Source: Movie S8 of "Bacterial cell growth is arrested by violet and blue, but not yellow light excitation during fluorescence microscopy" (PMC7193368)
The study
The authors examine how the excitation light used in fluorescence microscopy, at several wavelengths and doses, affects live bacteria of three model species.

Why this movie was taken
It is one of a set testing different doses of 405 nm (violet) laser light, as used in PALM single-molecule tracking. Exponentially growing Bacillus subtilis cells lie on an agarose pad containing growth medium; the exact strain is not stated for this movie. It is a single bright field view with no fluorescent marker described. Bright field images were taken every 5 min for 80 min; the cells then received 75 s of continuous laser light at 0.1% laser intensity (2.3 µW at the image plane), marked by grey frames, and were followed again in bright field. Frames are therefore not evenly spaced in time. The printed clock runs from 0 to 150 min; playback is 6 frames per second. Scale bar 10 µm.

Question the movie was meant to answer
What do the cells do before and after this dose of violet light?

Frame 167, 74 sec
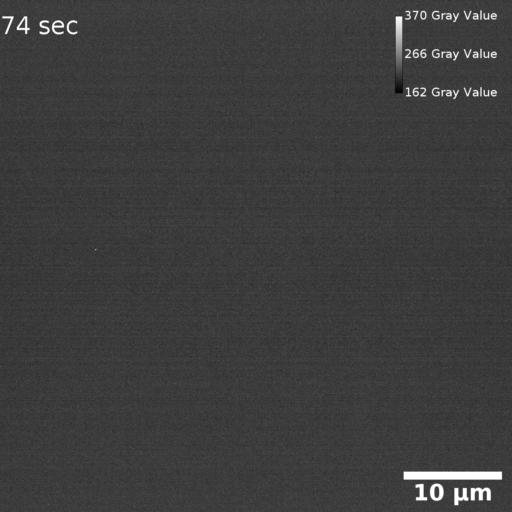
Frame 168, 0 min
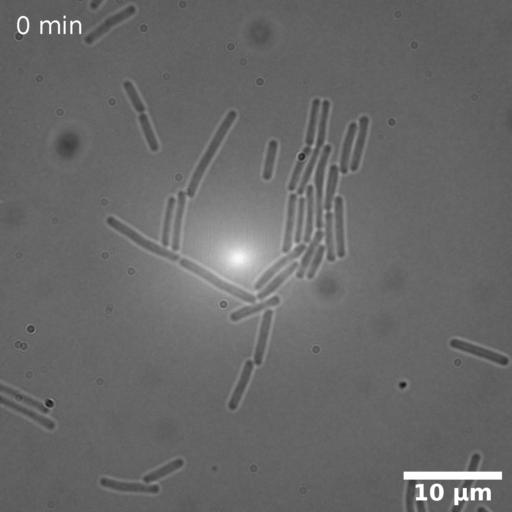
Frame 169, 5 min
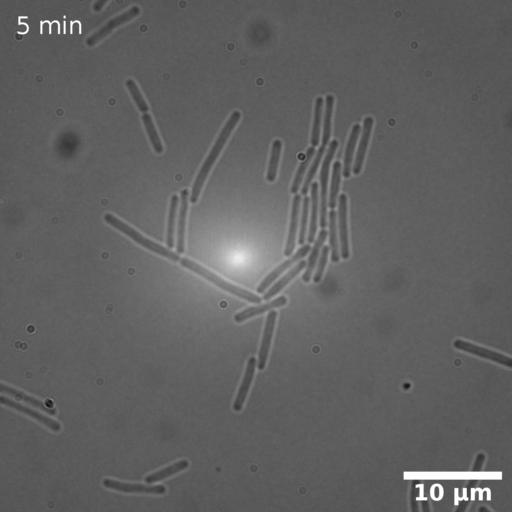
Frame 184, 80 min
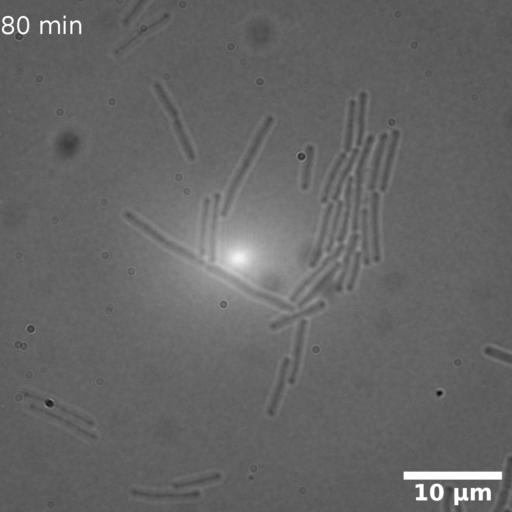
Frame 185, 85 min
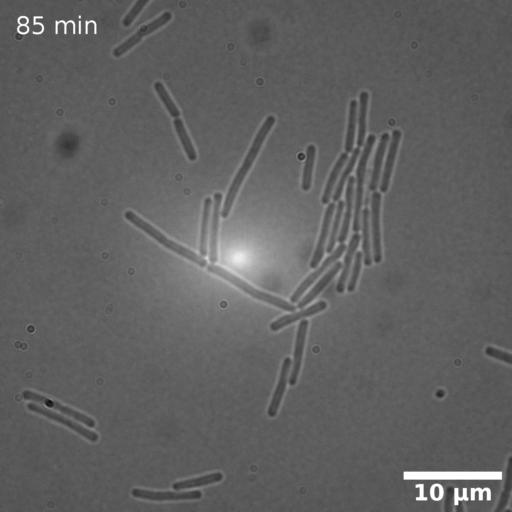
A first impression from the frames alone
Growth keeps its pre-light pace for about 10 min, then fades to a lasting stop by about 25 min. Frames show intact rods still elongating at 0 and 5 min on the second clock. The notes measured 5-7% per 5 min until about 10 min, 2-3% by 15 min and nearly zero by 25 min, with no resumption by 150 min. Immediate failure of membrane or energy supply should stop wall synthesis at once, so the delay is the informative feature. It could reflect running down ATP or lipid II precursors, a slow secondary oxidant (peroxide from lit medium), loss of a protein or RNA that cannot be replaced, or a regulated shutdown such as a stringent response. These mechanisms are inference. The true delay may be longer because the interval around the exposure was not recorded.

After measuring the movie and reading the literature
Bacteria keep growing, then stop after violet light
In one movie, all seven tracked Bacillus rods or rod pairs kept lengthening at their earlier speed for about ten minutes of the clock after a weak violet light exposure, then slowed together and had practically stopped by 25-30 minutes; whether the light caused this in every rod is not tested.

What could not be tested comes first. The movie set has no unlit pad of matching length, no beam image for this exposure, and one movie per dose. Light as the cause of the stop in this movie is therefore probable, not shown, and the mechanism is open.

What is seen is clear. Bacillus subtilis rods were still gaining speed on their pad, reaching about 4.6% per 5 min before exposure. After 75 s of weak 405 nm light they kept that pace for two recorded intervals (6 of 6, then 7 of 7 tracked objects), slowed together, and were at 1% or less by 25-30 min in 7 of 7. None resumed by 150 min, and length then declined slightly. Defocus comes after the stop and lengths agree on refocusing.

The clock is not continuous. The field was moved about 100 px, and 3 of 3 objects matched across the gap grew 10-14%, or 11-16 min of growth. The light lies somewhere in that gap; a faint imprint favouring a late time is marginal. The lag can be longer than shown, not shorter.

The delay argues against instant loss of elongation in these cells. It does not separate depleted energy or precursors, oxidants, lost molecules or a regulated shutdown.

Comparison of doses gives a lead only. The stronger exposure (S7) shows almost no elongation afterwards, but its cells grew about 11% across an unrecorded gap and its tail cell creeps, so a lag of up to 10 min may be hidden. The shorter exposure (S9) does not stop growth, although its rate could not be measured cleanly.

One result counts against local damage. If S8 had S7's beam, 3 of 7 objects received 0.3-3.5% of peak light, yet gained 15.9-17.6% against 14.2-16.3% for three inner ones. They lag only slightly. Either the beam was wider, or something common to the field stopped growth, possibly without light.

The paper reports arrest and shortening in S8 and calls it analogous to S7, where growth 'ceased immediately'. Its only 405 nm figure does not show S8, and the lag is not described, though a later stop after CFP light is. The nearest other paper opened follows E. coli under blue or green light.

Verdict: a real delay in one movie, unreported for this dose, extending known phototoxicity modestly.

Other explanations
1. Pad- or chamber-wide stop not caused by light (oxygen, nutrients, temperature, handling at the field move), about 25%. For: all 7 objects stop together whatever their estimated dose; no unlit control. Against: rates were rising; S9 still grows after about 145 min or more on its pad (60 + 30 + 55 min).

2. Diffusible product of lit medium, about 10%. For: would reach the far rods. Against (inference): a small molecule from a spot this size should dilute within seconds to minutes.

3. Focus or segmentation artefact, under 3%. Remainder: unknown.

Side question, whether the S8 beam was wider than the S7 beam: about 45%; if so the far-rod problem disappears and the main explanation gains. The S7 profile is read through a clipped colour scale. The averaged grey frames of S8 and S9 show a faint central bump (best sigma 60 px), but correlation is 0.2 and the same in both, so it may be a sensor pattern.

Clock artefact: light given early in the gap would lengthen the lag by up to about 15 min, not abolish it.

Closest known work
PMC7193368 (source, opened): same arrest, shrinkage and dose threshold. New here: the measured time course of 7 objects after one dose.

PMC11180605 (opened, passages only): nearest other paper opened; E. coli microcolonies grow slower or hardly grow under 490 or 517 nm light, followed as log area. Differs in species, wavelength and illumination; no lag after a single dose in the passages read.

PMC5639585 and PMC12211057 (not opened, abstracts): killing by 405 nm light, by viability.

Eight searches of titles and abstracts found no per-cell elongation course after one 405 nm dose in B. subtilis; full texts were not searched.

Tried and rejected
Fixed-threshold area as growth measure: changes with focus. Dating the light from grey frames: marginal imprint in S8, none in S9. Dating S7's light from cell shadows: undecided. Whole-chain length in S7 after the light: ends jump (471 to 500 px in one frame), so landmarks were used. S9 mask area: inflated by closing. S9 ridge length: 508 to 968 px after the light, but the same measure gives only 439 to 483 px in the 30 min before, when one isolated cell grew 76.4 to 96.8 px, so it shows continued growth and not a rate. That isolated cell could be followed for only one interval after the light (102.6 to 105.8 px). Fitting the S8 beam: too weak. Rod width for the scale conflict: not decisive.

